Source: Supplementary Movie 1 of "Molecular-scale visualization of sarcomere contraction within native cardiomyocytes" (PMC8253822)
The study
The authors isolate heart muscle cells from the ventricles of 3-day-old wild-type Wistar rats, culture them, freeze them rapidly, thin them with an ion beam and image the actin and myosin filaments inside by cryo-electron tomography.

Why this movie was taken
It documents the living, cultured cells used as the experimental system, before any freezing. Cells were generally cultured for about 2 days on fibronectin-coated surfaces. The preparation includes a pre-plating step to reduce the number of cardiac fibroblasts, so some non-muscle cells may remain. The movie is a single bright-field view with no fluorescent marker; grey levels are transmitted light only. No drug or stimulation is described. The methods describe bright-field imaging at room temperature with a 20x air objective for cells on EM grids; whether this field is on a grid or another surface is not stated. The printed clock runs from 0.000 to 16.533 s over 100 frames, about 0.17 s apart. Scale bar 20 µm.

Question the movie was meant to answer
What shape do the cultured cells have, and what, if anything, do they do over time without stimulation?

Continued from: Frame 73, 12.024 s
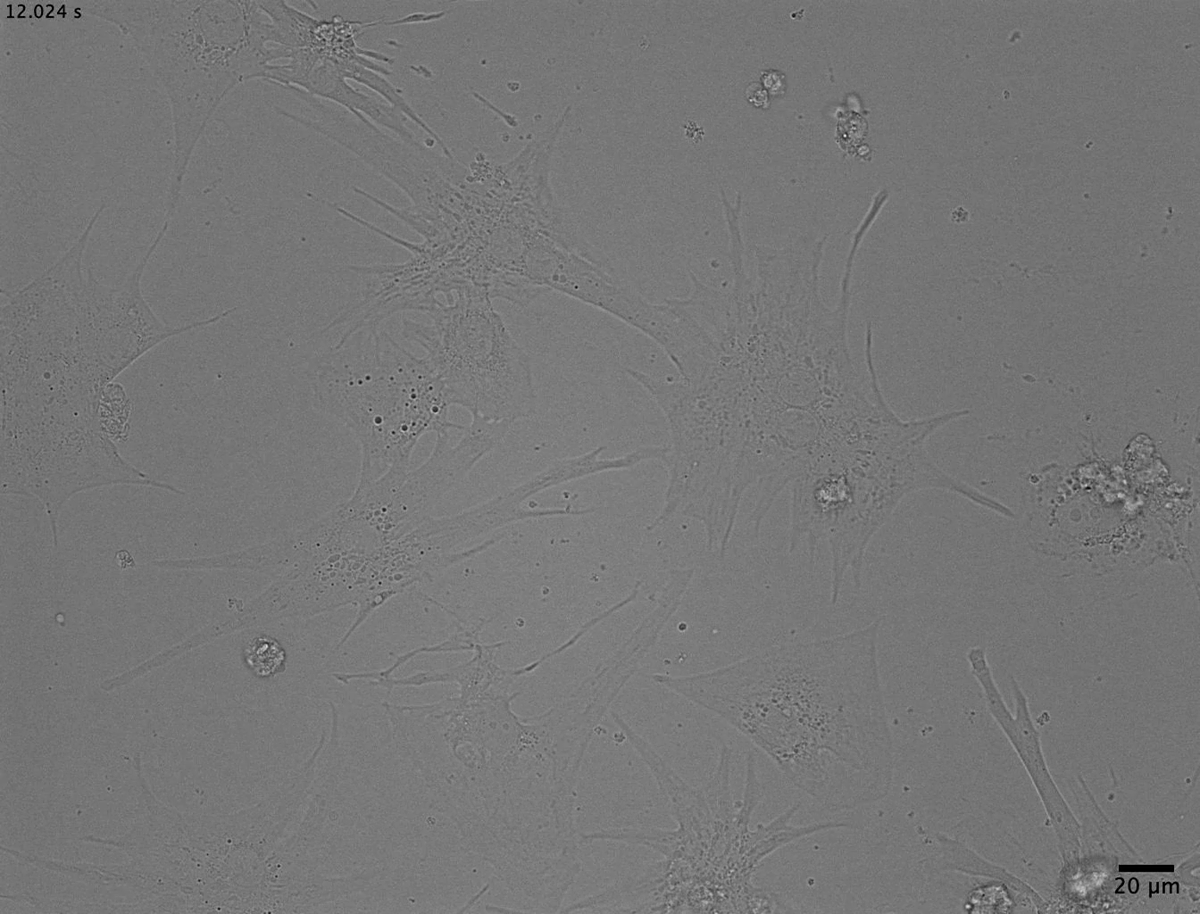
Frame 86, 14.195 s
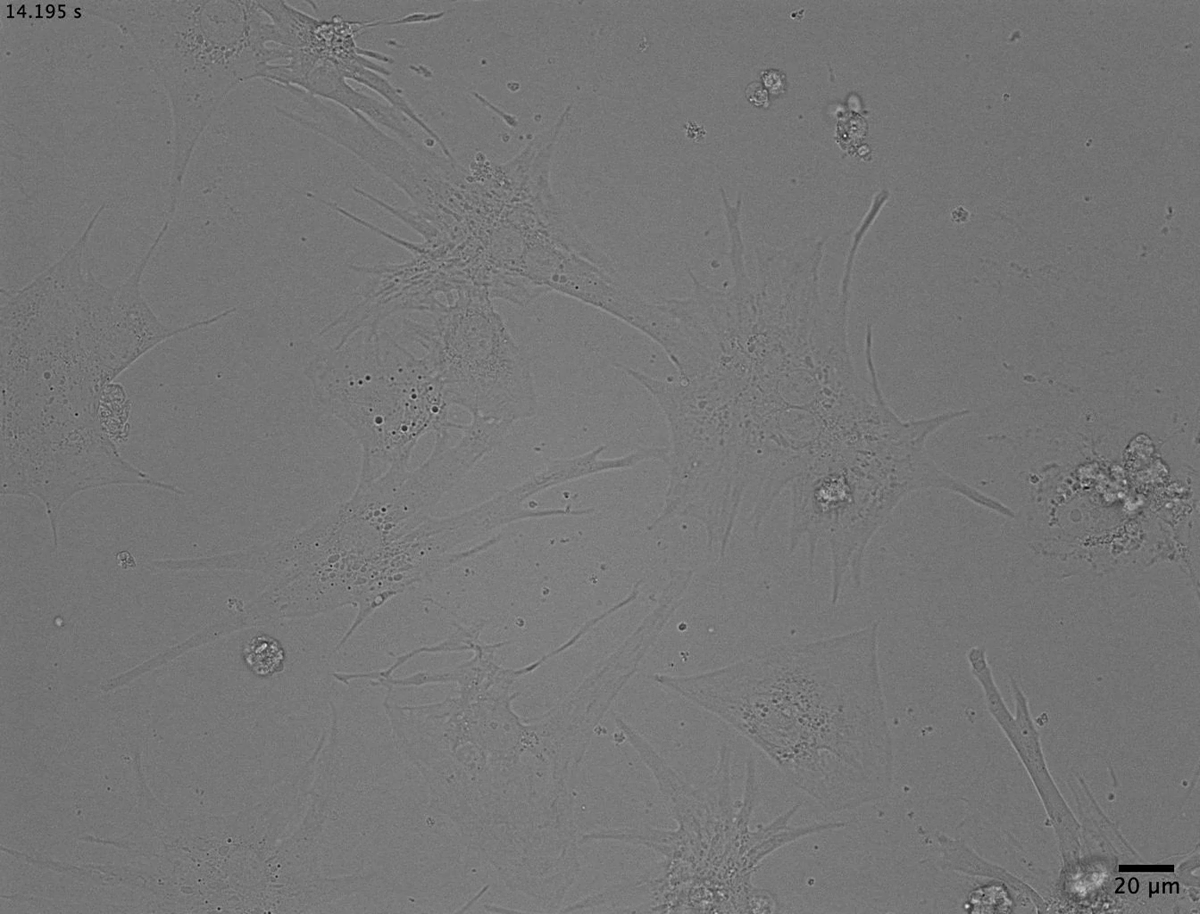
The connected group beats at 12.69 and 14.03 s, and 14.195 s catches the end of relaxation. The granule-rich elongated cell still lies about 0.1 µm from its resting layout, against roughly 0.5 µm at the peak one step earlier, so cross-bridges are releasing as calcium is presumably pumped away. The branched, star-shaped, droplet-filled and upper cells move at the same two moments, so activity is shared across the group and not confined to one cell.

The group's intervals stay between about 1.2 and 1.5 s, a regular rhythm with modest variation. The polygonal cell keeps its own, contracting at 12.36 and about 13.9 s. The lower star-shaped cell and its forked-arm partner fire together at about 12.3 and 13.6 s, and the crescent-edged cell near 13.1 s, about 2 s after its previous twitch.

The faint cell below the elongated one relaxes at about 12.2-12.4 s from its long contraction and shortens again from about 13.4 to 13.9 s. Its events are longer and less evenly spaced than those of its neighbours.

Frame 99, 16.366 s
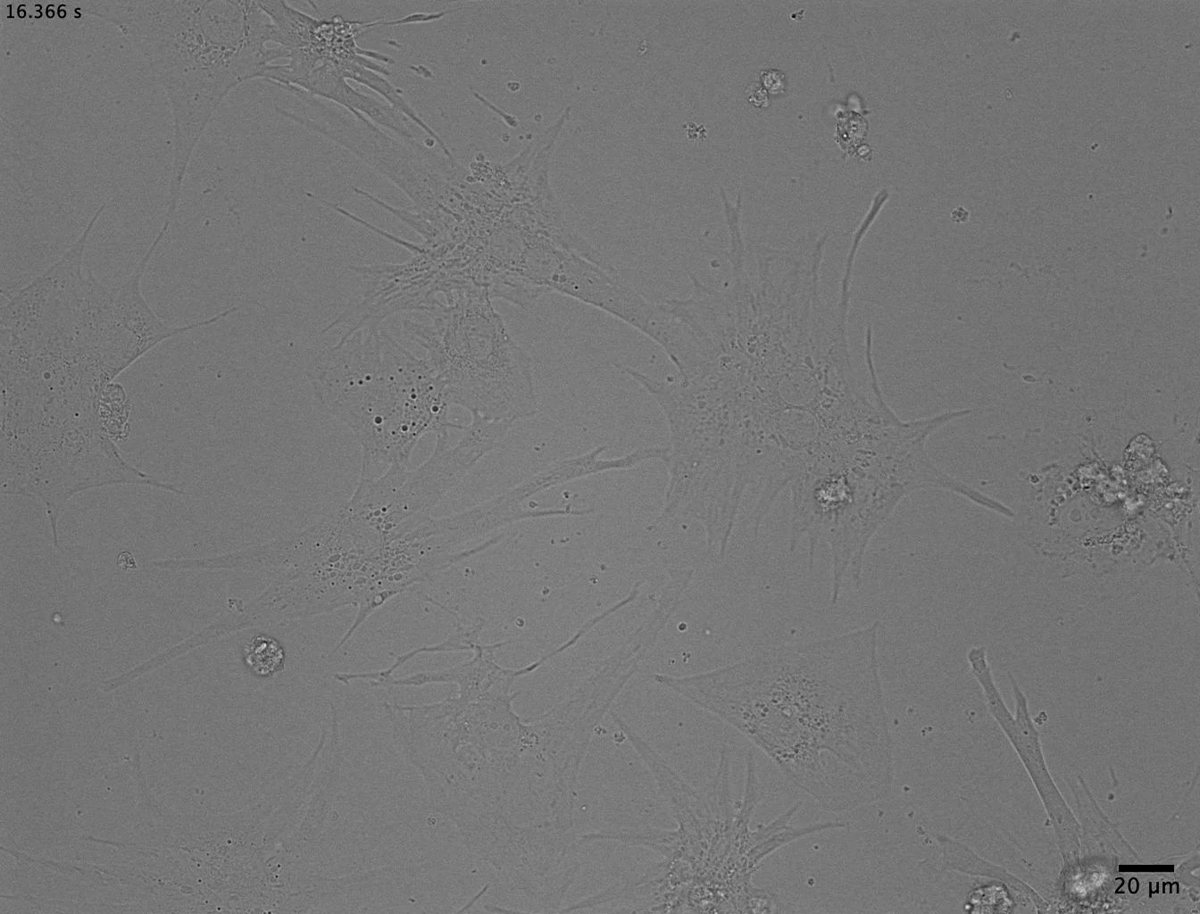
The connected group contracts once more, at 15.53 s, 1.5 s after its previous beat, and is at rest again by 15.7 s. At 16.366 s the granule-rich elongated cell is in diastole: its granule field lies within about 0.1 µm of its resting layout, and its lower process has not moved, although its faint tip varies in visibility.

This is the group's twelfth beat. Its mean interval is 1.40 s, about 43 beats per minute, with single intervals of 1.2-1.5 s. A 37 °C-incubated confluent culture of the same cell type beat at about 129 per minute (PMC3440323); a cooler bath, if used here, or fewer coupled cells could explain the slower pace, but neither was tested.

The polygonal cell beats alone at about 15.2 s and the lower star-shaped and forked-arm cells at about 14.9 and 16.0 s, with the crescent-edged cell near 15.1 s. Cells that touch have stayed together through every beat, while separate ones keep their own pace. The spread cell under the debris cluster shows no beat and may be a fibroblast or a quiescent myocyte.

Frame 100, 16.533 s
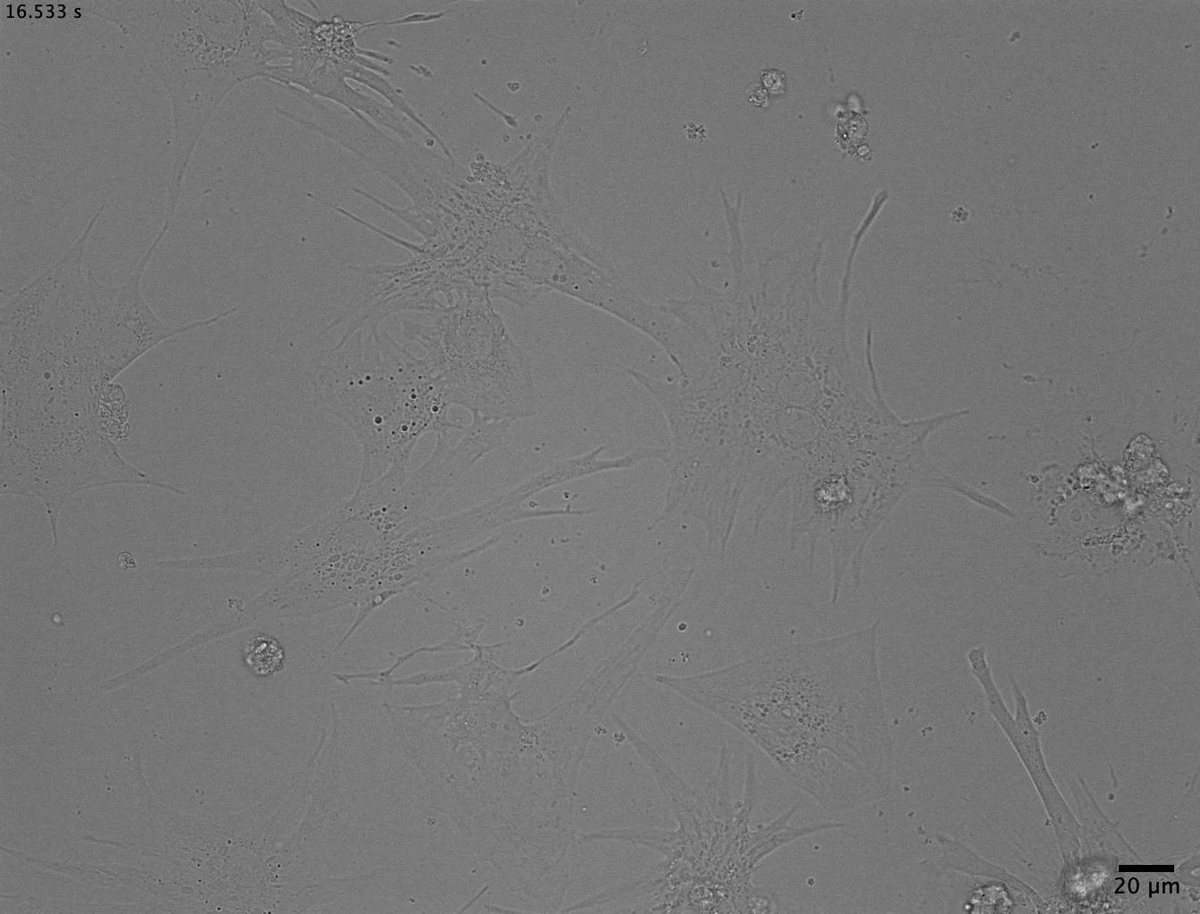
The connected group stays in diastole in this last 0.17 s: granules in the elongated cell lie within about 0.1 µm of their resting places, and the branched and star-shaped cells are equally still. About 1.0 s has passed since the group's last beat, shorter than any of its intervals so far (1.2-1.5 s), so the pause is expected and does not mean that the cells have stopped. The membranes are probably drifting back toward threshold while calcium remains low.

The lower process of the elongated cell keeps its position to well under a micrometre. Its thin tip fades and reappears because the image softens slightly here, which also alters how distinct the nuclei look.

The lower star-shaped cell, the forked-arm cell and the polygonal cell are likewise between beats. The recording ends with the cells flat, anchored and branched as they began.

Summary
Cultured neonatal ventricular cells grip the surface through adhesions, and in the muscle cells calcium-triggered myosin pull on actin shortens myofibrils between those anchors. That mechanism comes from other work, as this movie shows neither calcium nor sarcomeres. Throughout, the cells stay flat, polygonal, star-shaped or branched, with steady margins.

Most of the cells beat. A connected group, including the elongated, droplet-filled, oval-nucleus, branched and star-shaped cells, the cells above the branched one and an outlying cell joined by a long arm, contracts together twelve times, from 0.17 to 15.53 s. Each beat moves granules by a few tenths of a micrometre, up to about 1 µm, and is mostly over within 0.2-0.3 s. Cells apart from this group keep other rhythms: the broad polygonal cell, a lower star-shaped cell moving with the forked-arm cell, and a slow crescent-edged cell. A faint cell below the elongated one makes slow, irregular shortenings lasting about 0.6-0.9 s.

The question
The movie answers the shape question clearly: thin, spread cells, polygonal, star-shaped or elongated with tapering arms, rather than adult-like rods. It also answers the activity question: the cells contract spontaneously and rhythmically without described stimulation. The connected group beats every 1.40 s on average (about 43 per minute, single intervals 1.2-1.5 s). The polygonal cell has nearly the same mean interval (1.4 s) but drifts in and out of step; the lower star-shaped pair beats about every 1.1 s and the crescent-edged cell about every 2.0 s. The beats last one or two of the 0.17 s sampling steps, so true peak shortening and any delay between cells are unresolved. The cell under the debris cluster shows no beat and may be a fibroblast or a resting myocyte. No cell visibly crawls or changes its overall shape.

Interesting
1. Contact goes with a shared rhythm: touching cells move within the same 0.17 s step at every beat, whereas the polygonal cell does not follow the group. I am fairly confident of the timing and moderately sure that gap junctions explain it; mechanical pull could help. In mouse heart cells, contact is known to synchronise two rhythms, and fibroblasts can link myocytes electrically (PMC3123623). Fast voltage or calcium imaging with a gap-junction blocker, then connexin-43 staining, would test it.

2. Some movement may be passive. The oval-nucleus cell is drawn toward the branched cell and slightly stretched, and the droplet-filled cell moves less than its neighbours. Confidence is low to moderate. Calcium imaging followed by cardiac troponin and vimentin staining of the same cells would separate pulled cells from contracting ones, and traction force microscopy would show how far the anchored arms bear the load.

3. The star-shaped area holds two nucleus-like ovals and draws toward two separate centres in the same beat. It could be two overlapping, coupled myocytes or one binucleate cell with two myofibril arrays, since binucleation begins around day 4 in rats (PMC4414482). Confidence is low. Membrane, DNA and sarcomere labels imaged in three dimensions would decide.

